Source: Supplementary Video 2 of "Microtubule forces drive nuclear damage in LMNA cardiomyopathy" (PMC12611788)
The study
The authors image living, isolated adult rat and mouse cardiomyocytes made to beat by electrical stimulation. They measure how sarcomere contraction relates to nuclear deformation, and test the roles of the nuclear lamina, the LINC complex (which links cytoskeleton to nucleus) and microtubules.

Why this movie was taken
It shows the microtubules around the nucleus in a live, wild-type adult rat cardiomyocyte paced at 1 Hz; no drug or genetic perturbation is mentioned. Microtubules are labelled with SPY-555 tubulin and DNA with Hoechst. The colours are not stated; orange is presumably tubulin and cyan DNA. The paper calls the microtubules surrounding the nucleus the perinuclear microtubule cage. Single panel, one nucleus, close up. The printed clock runs from 00:00 to 00:00.572, read as seconds, so less than one pacing period. The frame interval is not stated for this movie. Scale bar 2 µm.

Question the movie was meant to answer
What happens to the microtubules around the nucleus, and to the nucleus itself, during an electrically stimulated beat?

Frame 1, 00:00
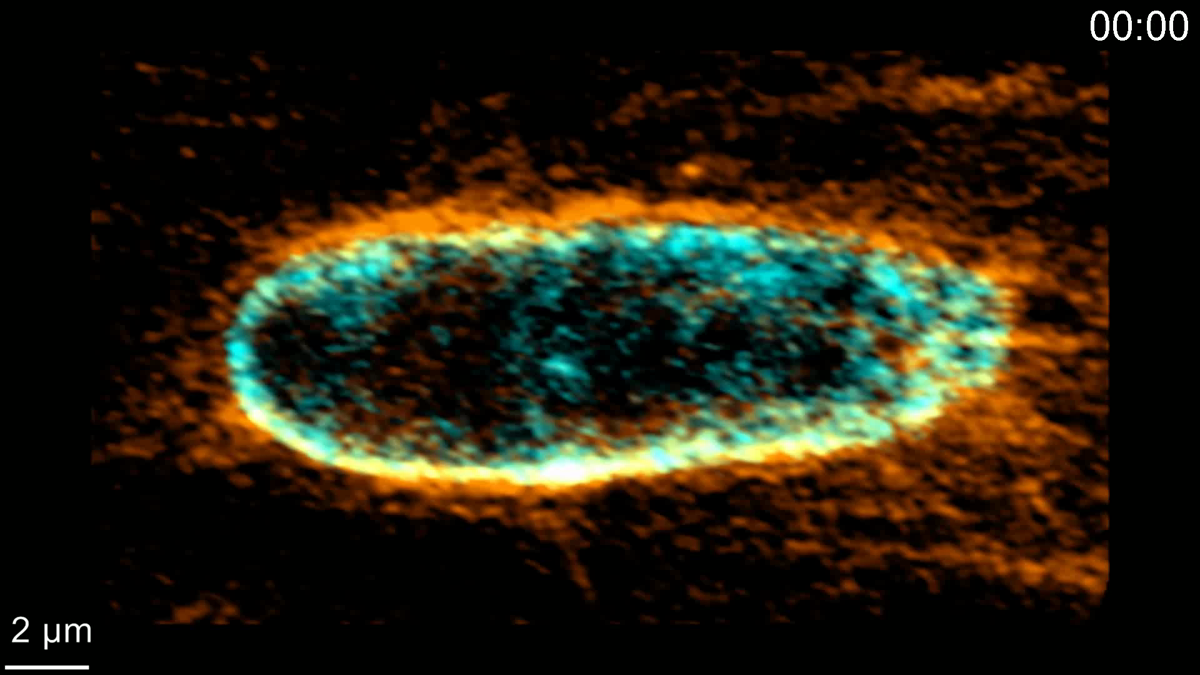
This adult cardiomyocyte nucleus sits among contractile myofibrils, wrapped in a microtubule cage that is densest along its two long flanks. Tubulin forms a nearly continuous band there, closely apposed to the DNA edge, while sparser tubulin strands run out from one pole roughly along the nuclear long axis, probably between the unlabelled myofibrils. Hoechst is strongest at the nuclear rim, consistent with heterochromatin held against the lamina, with a few weaker foci inside. The faint tubulin signal over the interior probably comes from microtubules above or below the nucleus, or from noise.

In cardiomyocytes generally, the nuclear envelope organises many microtubules (PMC7725499), and LINC complexes tie the cytoskeleton through the envelope to the lamina. Each electrical stimulus releases calcium, sarcomeres shorten by roughly a tenth, and the nucleus experiences that strain; microtubules, being stiff in compression, can buckle and spring back (PMC13070253). The beat will test whether the cage moves with the nucleus, bends or presses into it.

The nucleus is now long and smooth, about 18.6 by 6 µm, and the cage follows its flanks without obvious kinks, apart from a shallow rise and dip in the tubulin band over the middle of the upper flank. That fits a relaxed cell before contraction, but one frame without visible sarcomeres cannot establish the phase.

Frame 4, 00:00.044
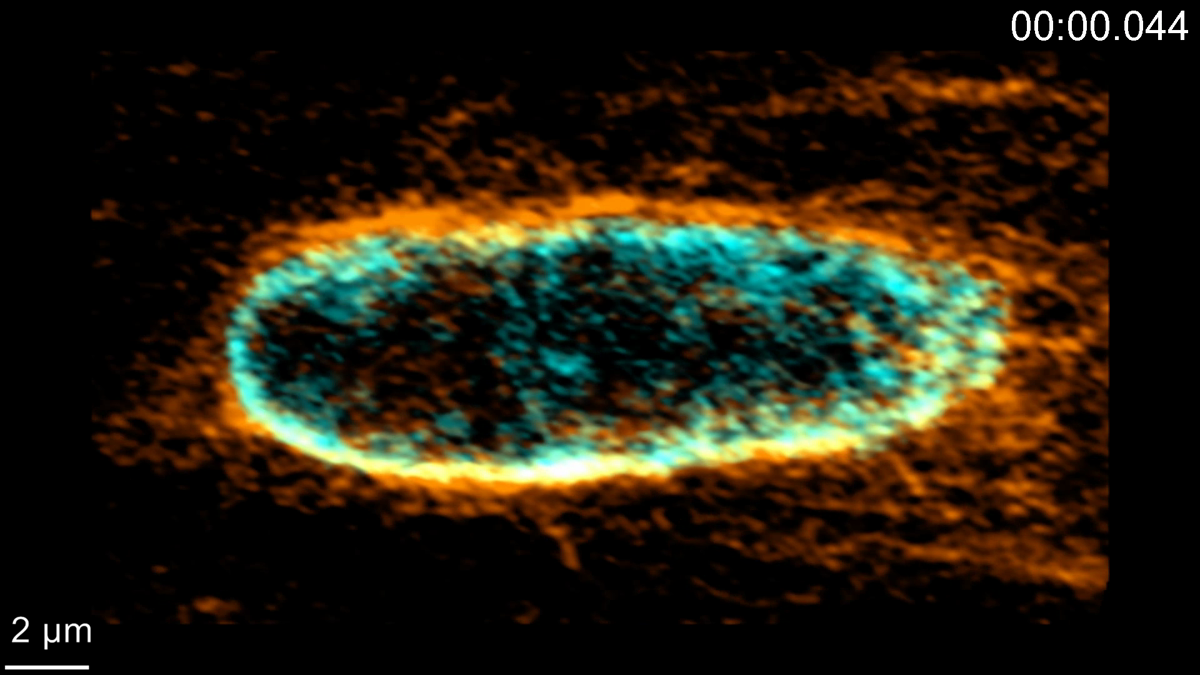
The nucleus and its cage have not visibly deformed over these 44 ms. The nucleus keeps its length to within about 0.1 µm, both poles stay in place, and the tubulin bands still follow the flanks without kinks. If it followed a sarcomere shortening of about a tenth in full, it would lose more than 1 µm, so little or no contractile strain has reached it yet.

This supports the earlier reading of a relaxed cell. In rat cardiomyocytes, calcium release and crossbridge recruitment delay shortening by some tens of milliseconds after a stimulus, so the cell may be in that delay or still in diastole; the movie does not mark the pulse. The fine Hoechst and tubulin speckle does differ, including in the strands beyond one pole, but chromatin is unlikely to reorganise this quickly without a shape change, so noise or slight focal drift is more likely. This is a useful resting reference for the beat.

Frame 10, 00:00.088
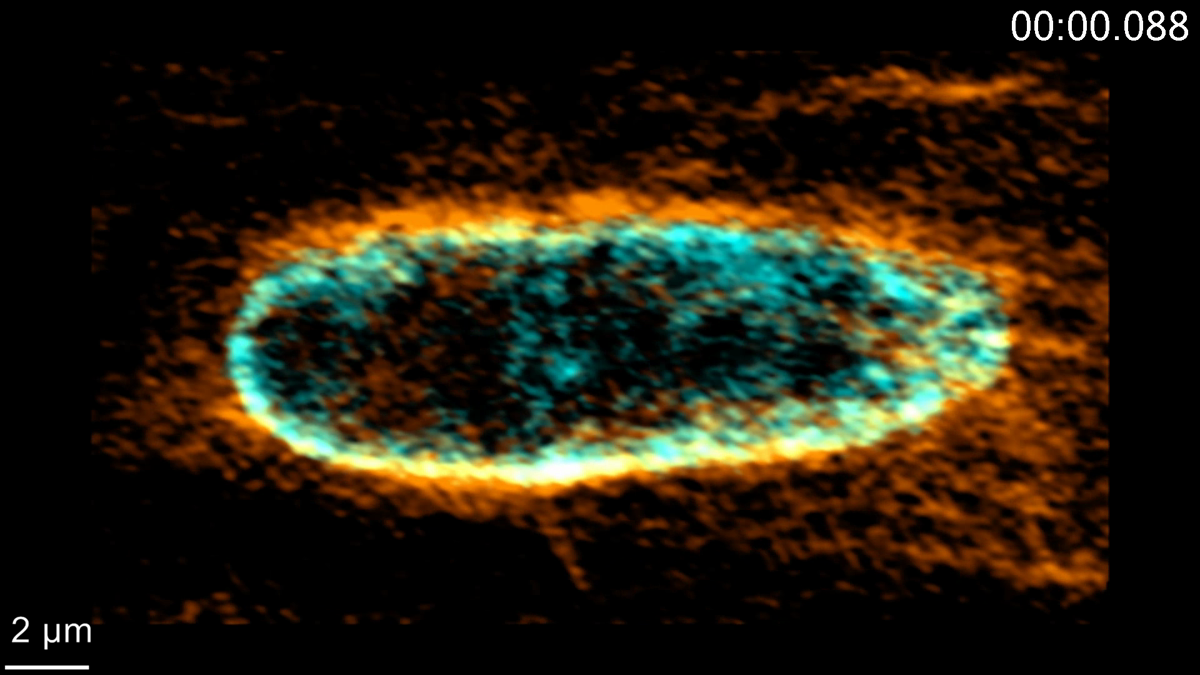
The nucleus is still essentially undeformed at 88 ms. Both poles hold their positions to about 0.1 µm, its width is unchanged, and the dense tubulin bands still hug the flanks without buckling. Contractile shortening therefore has not measurably compressed it. If the pulse came near clock zero, some sarcomere shortening would normally be expected by now in a rat cardiomyocyte, so this weakens the idea that we are watching the brief delay after a stimulus. The cell is more likely still in diastole, although the pulse is unmarked and no sarcomeres are visible.

The one difference is beyond the more tapered pole, where thin tubulin strands that were traceable, including a short oblique one below the flank, have lost definition. Microtubules starting to move or leaving the focal plane could do this, but so could noise; the strand beneath the middle of the nucleus stays in place, so I would not call it the start of contraction or microtubule disassembly.

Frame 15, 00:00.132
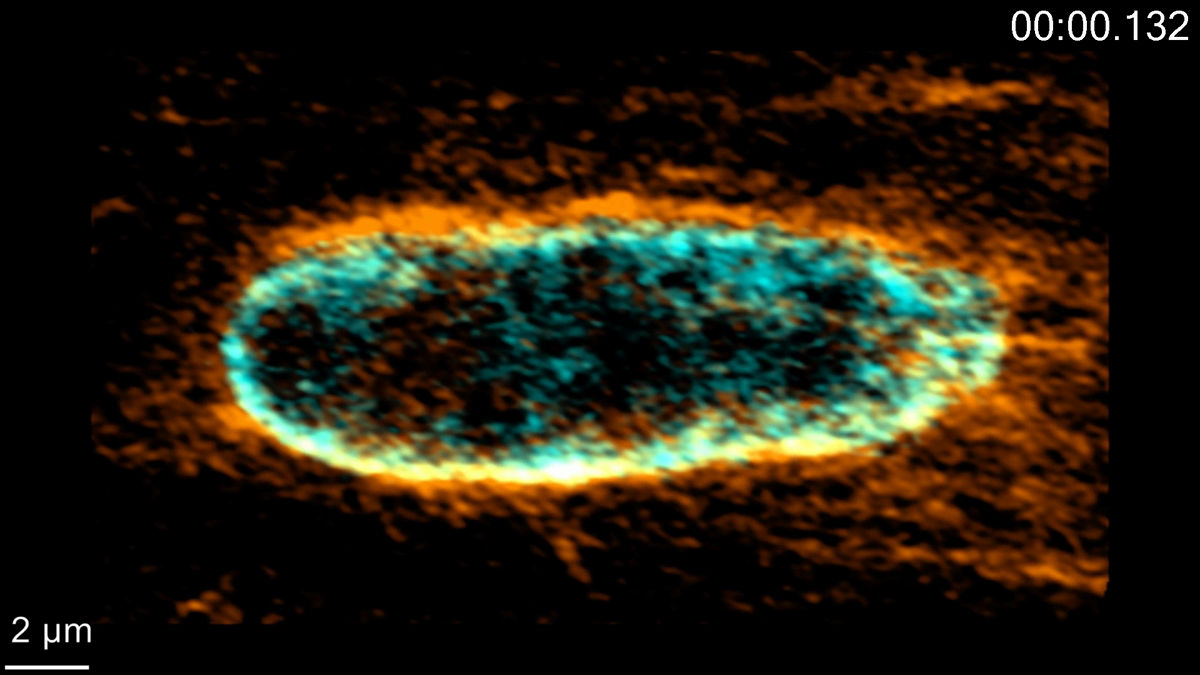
The nucleus still carries no measurable contractile strain at 132 ms. Both poles sit about 0.1 µm further toward the blunt end, so the length between them is unchanged, at about 18.5 µm. Compression by shortening sarcomeres would bring the poles together; a shared shift this small is instead a slight translation, perhaps the first tug of a contraction elsewhere in the cell, or just drift. The dense cage still runs along both flanks without buckling.

The tapered pole has a slightly less even outline, with faint dips on both sides, but the flicker there is similar in size, so I would not yet call it cage pressing into the envelope. An axial tubulin strand leaving that pole is clearer again, as are strands below it. Their return favours noise or small focal changes over microtubule loss as the reason they faded at 88 ms. Diastole, or at most the very start of the beat, remains the best reading.

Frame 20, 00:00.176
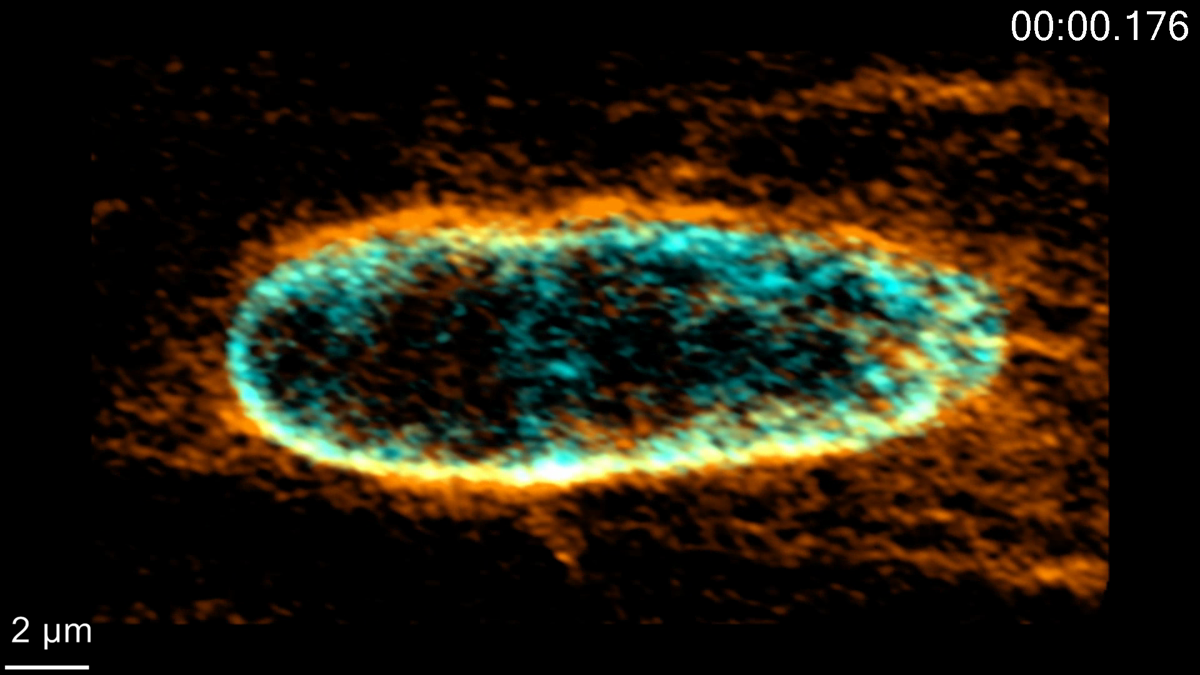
The nucleus remains mechanically quiet at 176 ms: it still measures about 18.5 µm pole to pole, and the microtubule cage lies against both flanks without buckling. The blunt pole has moved back by about 0.1 µm while the tapered pole holds still, which is too small to count as compression and weakens my suggestion that the earlier shift was a first tug.

The tapered pole again has a smooth, rounded outline. The faint dips at 132 ms have not persisted, so they were probably flicker rather than the cage indenting the envelope. The axial tubulin strand leaving that pole now tilts slightly, but the oblique strand below the mid-nucleus stays anchored, so the cage shows no coordinated movement.

Rat cardiomyocytes are usually well into shortening by 176 ms after a stimulus, so a pulse near clock zero now looks unlikely. The cell is most likely still in diastole, giving a resting baseline with about 0.1 µm of jitter.

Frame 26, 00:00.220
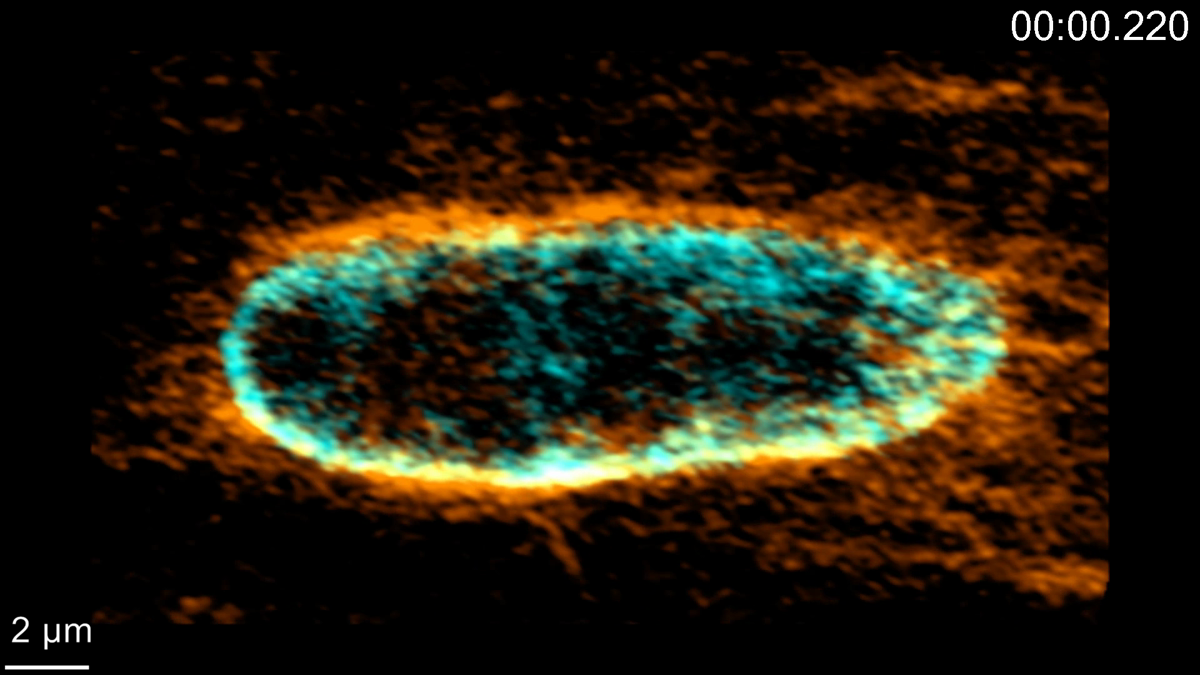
The nucleus is still at its resting length at 220 ms, with no sign that shortening sarcomeres are compressing it. The tapered pole holds its place and the blunt pole lies about 0.1 µm further out, so the nucleus is if anything marginally longer, within the established jitter and opposite to what contraction would do.

The cage remains closely apposed to both flanks. The oblique strand below mid-nucleus is thinner and straighter but keeps the same root and direction, so the microtubules there are neither buckled nor dragged along the cell. A short, dense tubulin streak on the upper shoulder near the tapered pole has become diffuse, and that pole looks slightly more pointed. Local cage rearrangement could do this, but with no matching movement of the nucleus, focal change or noise is more likely.

Diastole remains the best reading. With about 350 ms of recording left, a full rat cardiomyocyte twitch could still fit.

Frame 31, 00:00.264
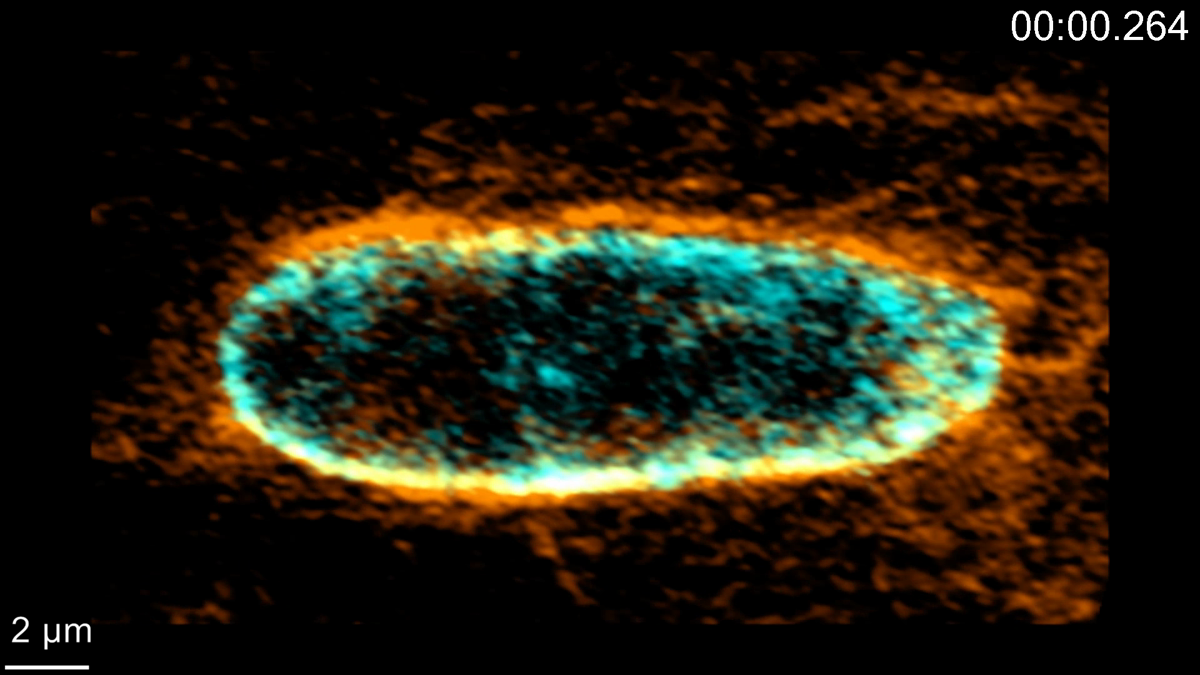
The nucleus and its cage now make their first coherent movement, but without compression. Both flanks, the axial strand leaving the tapered pole and the strand high above that pole all shift sideways by roughly 0.1 to 0.4 µm, the lower flank more than the upper, so the nucleus also tilts slightly. It stays about 18.6 µm long but measures about 0.15 µm wider. Because cage and nucleus travel together, the microtubules are not visibly sliding over the envelope or pressing into it.

The tapered pole looks blunter, and the cage on its upper shoulder is now a crisp, straight bundle running just past the pole. The axial strand leaving that pole, nearly straight until now, curves at its outer end, and tubulin beyond the pole is less aligned with the long axis than at rest. Microtubules there may be starting to bend before the nucleus itself shortens. However, the tubulin haze over the nuclear interior also weakens, so the optical section probably lies at a slightly different height; that could produce the extra width and the crisp bundle, since new polymer would be unlikely to extend that far in 44 ms.

Shortening beginning elsewhere in the cell could carry this region sideways and through the focal plane before local strain builds, but passive drift would look the same. Diastole is therefore less secure; poles drawing together next would favour contraction.

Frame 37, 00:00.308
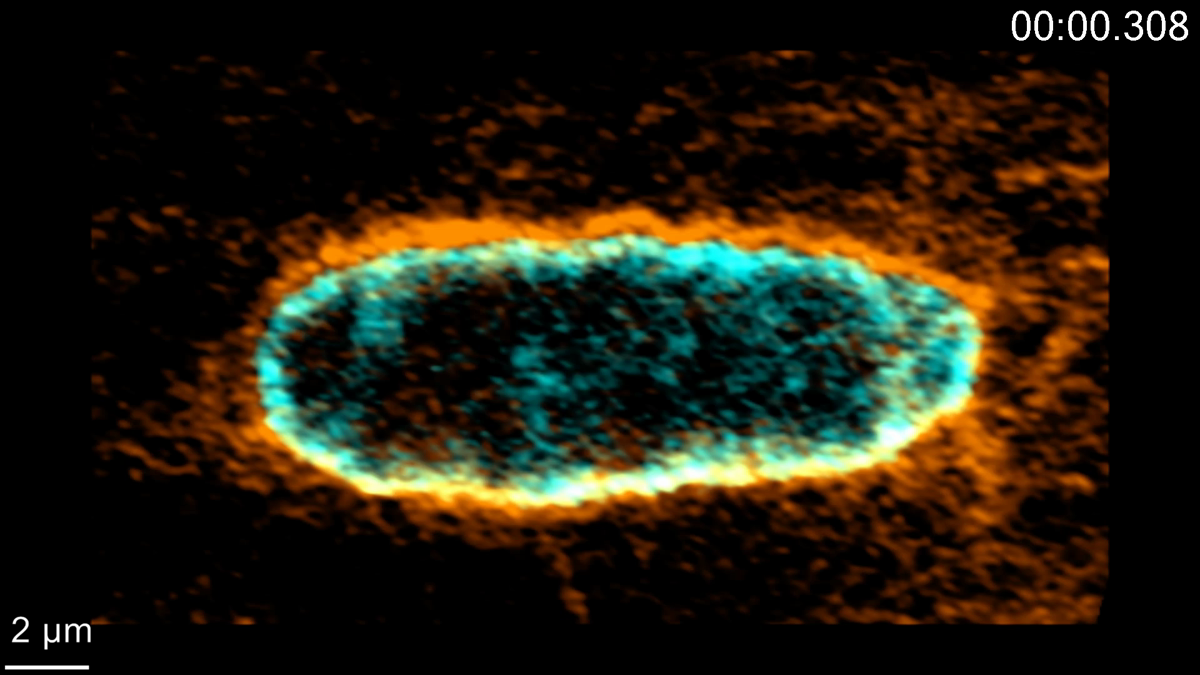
The beat has now reached the nucleus and is compressing it along its long axis. Both poles move inward, the blunt one by about 0.9 µm and the tapered one by about 0.5 µm, so the nucleus shortens from 18.6 to about 17.2 µm. That is 7-8% in 44 ms, far beyond the 0.1 µm jitter, and neither drift nor translation would draw both poles together like this. Sarcomere shortening is the likely cause, although no sarcomeres are labelled here; in the study's companion movie of another paced rat cardiomyocyte, sarcomeres and nucleus shorten together by about 7%. The earlier sideways shift, which continues by another 0.1 to 0.2 µm, was therefore probably the beat's onset, with the pulse shortly before it.

The width barely changes over this interval, so displaced volume may bulge out of plane. The tubulin haze over the nuclear interior has fallen to about half its early level, so the section has probably moved relative to the nucleus and could hide or mimic widening.

The cage shortens with the nucleus and stays closely apposed, but both flanks are now uneven, with shallow dips and a more angular lower DNA outline near the blunt end. Compressed microtubules may be bending and pressing on the envelope, or slack envelope may be wrinkling by itself. Beyond the tapered pole, the axial strand gives way to more oblique and transverse tubulin, while strands below the flank keep their axial alignment. That fits local buckling ahead of the pole, though a new focal plane remains possible.

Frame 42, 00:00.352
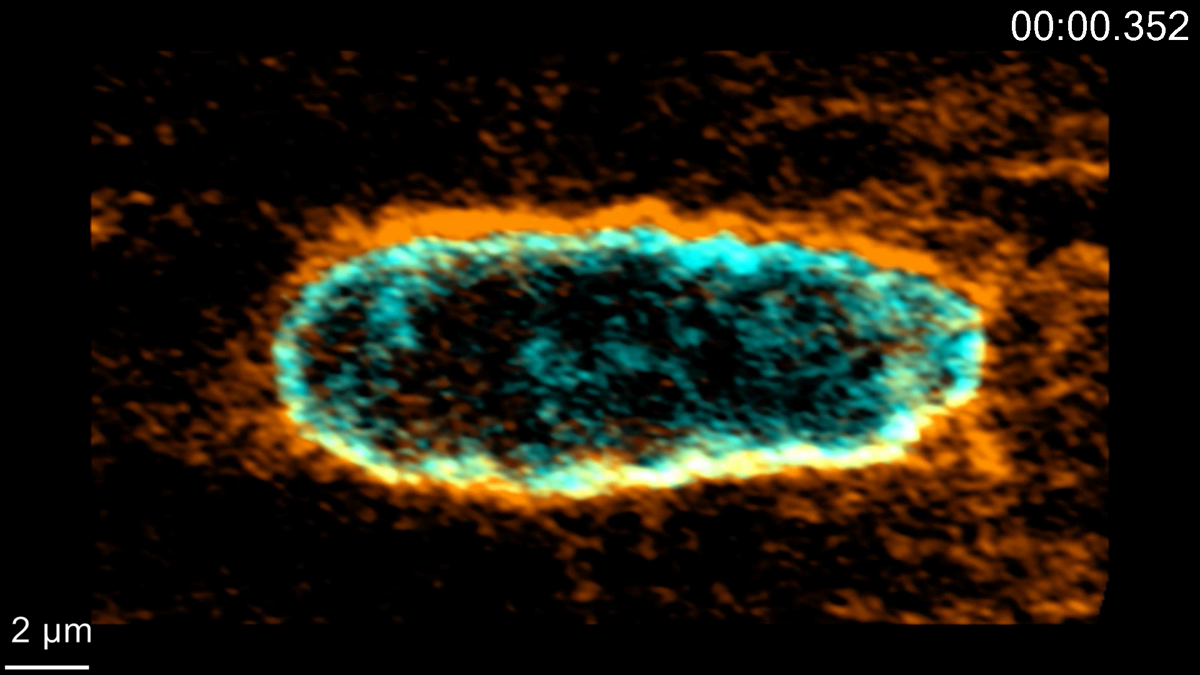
The contraction is still compressing the nucleus, but the rapid phase is ending. It shortens by only about 0.3 µm over this interval, against 1.4 µm in the last, and now measures about 16.9 µm, 9% below rest. The blunt pole does nearly all of this, moving inward about 0.4 µm, while the tapered pole stays within about 0.15 µm. The nucleus is probably near peak sarcomere shortening.

Chromatin foci in the blunt half and centre travel with that pole, whereas the rim patch toward the tapered end barely moves, so the compression passes through the interior rather than only denting one end. Width is unchanged, and both flanks move back sideways together by about 0.2 µm.

The cage remains apposed, and the nuclear outline is now at least as uneven as at 308 ms: the lower edge near the blunt end is still stepped, the tapered pole has angular corners, and the upper DNA edge follows a dip in the tubulin band beside its crest. Irregularity that persists as shortening peaks favours real deformation of the envelope. The crest itself was faintly present before the beat, so its travelling with the nucleus shows attachment to it rather than pressing. Tubulin beyond the tapered pole has lost still more of its axial alignment, as expected if microtubules there buckle in step with compression. The oblique strand below mid-nucleus survives as a faint, broken trace, more likely displaced from focus than depolymerised.

